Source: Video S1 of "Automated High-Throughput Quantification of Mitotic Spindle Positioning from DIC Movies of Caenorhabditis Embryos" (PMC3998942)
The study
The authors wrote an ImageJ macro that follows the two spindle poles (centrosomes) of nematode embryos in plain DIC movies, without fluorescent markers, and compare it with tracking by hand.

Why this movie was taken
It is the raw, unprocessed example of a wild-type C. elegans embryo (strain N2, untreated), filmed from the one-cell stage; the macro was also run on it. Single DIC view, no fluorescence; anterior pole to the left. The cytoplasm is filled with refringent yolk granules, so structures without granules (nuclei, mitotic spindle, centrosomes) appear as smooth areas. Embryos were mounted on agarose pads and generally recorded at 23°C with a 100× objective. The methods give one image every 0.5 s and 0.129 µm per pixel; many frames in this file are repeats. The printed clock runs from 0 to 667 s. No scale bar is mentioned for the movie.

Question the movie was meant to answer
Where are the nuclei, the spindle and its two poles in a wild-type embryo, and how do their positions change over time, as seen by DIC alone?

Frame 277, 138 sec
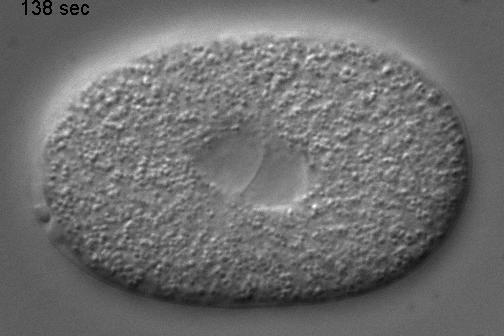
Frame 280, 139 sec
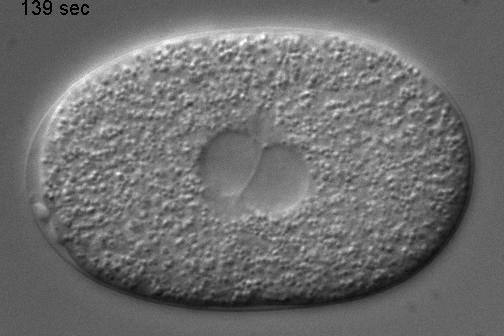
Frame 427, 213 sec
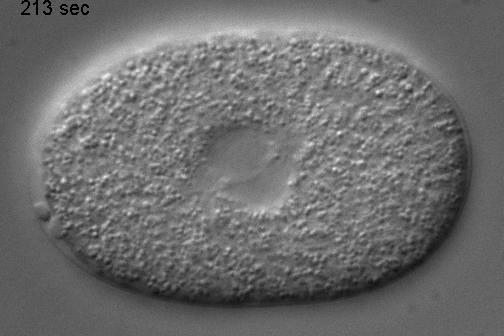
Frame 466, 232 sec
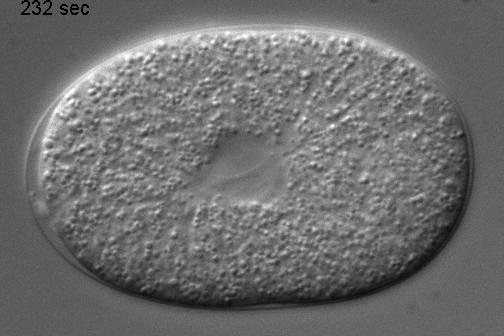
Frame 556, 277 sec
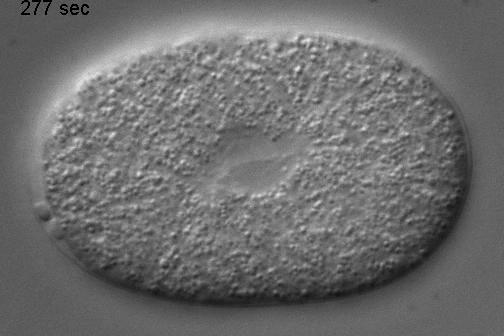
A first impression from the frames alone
One tilt sense seems to persist from pronuclear rotation, through spindle rocking, to the offset of the daughter nuclei. Seen: the pronuclear boundary turns so that the centrosome from one flank goes posterior, leaving a residual lean in that sense before the spindle moves. Later the swings are lopsided in the same sense. By the notes, tilts toward that side are about 15° (397-400 s), 12-14° (420 s) and 10° (453 s). On the other side they are about 10° (387 s), 5° (411 s) and near zero (433-439 s). At the end P1's nucleus lies toward that same flank and AB's toward the opposite one. Established: rocking is usually treated as an oscillation about the long axis. Inference: the oscillation runs around a tilted mean that drifts, so the two flanks may differ in force-generator activity, or the earlier rotation may bias later pulling. Tilt of the embryo in its mount could also offset every angle.

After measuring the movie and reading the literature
Spindle swings lean only slightly one way
In the one normal worm embryo that could be measured, the spindle rocks around a line about 2 degrees off the egg's long axis, and in two other embryos the spindle first leans against the direction of its earlier rotation, so a lasting bias is not supported.

The tests that could settle the claim were not possible here: there is only one confirmed N2 embryo with both rotation and rocking, no GPR-1/2 depletion movie among those opened, and no depth information. What follows is measured angles; any cause is untested.

After the pronuclei meet, the pair and its centrosomes turn towards the long axis of the egg. Here the upper centrosome becomes posterior. The turn is unfinished when the spindle forms: tilt is still about 16° posterior-up 38 s before anaphase and about 3° at onset. That lean is the end of rotation.

The authors' tracked version gives the rocking directly, and my own tracker agrees (r = 0.98). The reader's angles are right. A damped oscillation fits around +4°, drifting down. The egg itself lies about 1.7° off horizontal in the same sense, though single frames give 0.7-4.2°. The corrected centre is about 2° off the cell axis. The posterior pole's extremes are equal, +3.00 and −2.97 µm, and 2° is under 1 µm across the spindle, near the paper's 0.6 µm manual tracking spread. Against my reading, averages of neighbouring extrema are all positive, two upward swings reach 3 µm but only one downward, and the posterior pole later stays near +1 µm. Part of that late offset is tracker, since ACT runs above the manual curve in Fig 4C. A small real offset in this embryo is therefore likely.

The line joining the AB and P1 nuclei starts near 3° and opens to 9-10° over two minutes, mainly as the AB nucleus moves down, whereas the poles had been at 2-4°. Its sign is the same, but most of its size is new.

In 0 of 2 other testable embryos is one sign kept. In Video S11 the upper centrosome goes posterior, but the spindle then lies 5-7° the other way; its last, larger swings average +1.7°, in the rotation sense. In Video S7 (C. briggsae) the lower centrosome goes posterior, yet the spindle tilts 3-6° up and ends level. One is another species and the other has no stated strain, so N2 is not excluded. In Fig 4D the klp-7 posterior pole also starts on one side and swings furthest to the other.

The paper already plots these swings for apparently this embryo without comment (Figs 1B, 4C). Spindle angle to the long axis is a routine measure (PMC13340844). I conclude that the asymmetry is small and partly the axis, and that a memory of rotation is not supported; a set of N2 embryos with depth would be needed to revive it.

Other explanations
A. Stronger pulling on one flank (about 10%). For: positive mean in this embryo. Against: equal largest excursions; no force was measured. B. Rotation direction biases later pulling (about 5%). For: same sign in S1, and in S11's last swings. Against: opposite sign in S11's first swings and in S7; but these are not confirmed N2. C. Offset wholly from axis choice, egg shape or depth tilt (about 10% as the full cause, and part of the best reading). For: single-frame axis estimates range 0.7-4.2°, the egg's ends differ, and one DIC plane cannot show depth. Against: moment and ellipse fits agree. D. Tracking bias. Against: independent tracker r = 0.98 and manual curves with the same swings. For: in Fig 4C the ACT curve runs above the manual one late, so the late offset is partly tracker.

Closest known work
Nearest: PMC13340844 (opened in passages) measures spindle angle to the embryo long axis at −60 s, anaphase onset and anaphase end in many C. elegans zygotes, and ties final angle to the balance of pulling and centring. Same quantity. Left over: a continuous oscillation centre in one embryo, compared with rotation direction; the passages read do not make that comparison. PMC5794175 (opened in passages): transverse oscillations relative to the cell equator across nematodes; anterior-posterior amplitude differences, no flank bias in those passages. PMC7394549, PMC4269833 (abstracts only): chiral cortical flows; no tilted rocking centre in the abstracts.

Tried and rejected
Longest-diameter axis: scattered from −5 to +9° between frames; moment and ellipse fits used instead. S9 outline spoiled by a neighbouring embryo. S11 tracker jumps at the posterior pole in the last frames, so its late +1.7° is less certain. My tracker was validated against S2 only on S1. S2 title and graph frames excluded. Searches on flank asymmetry and rotation memory found no direct report.

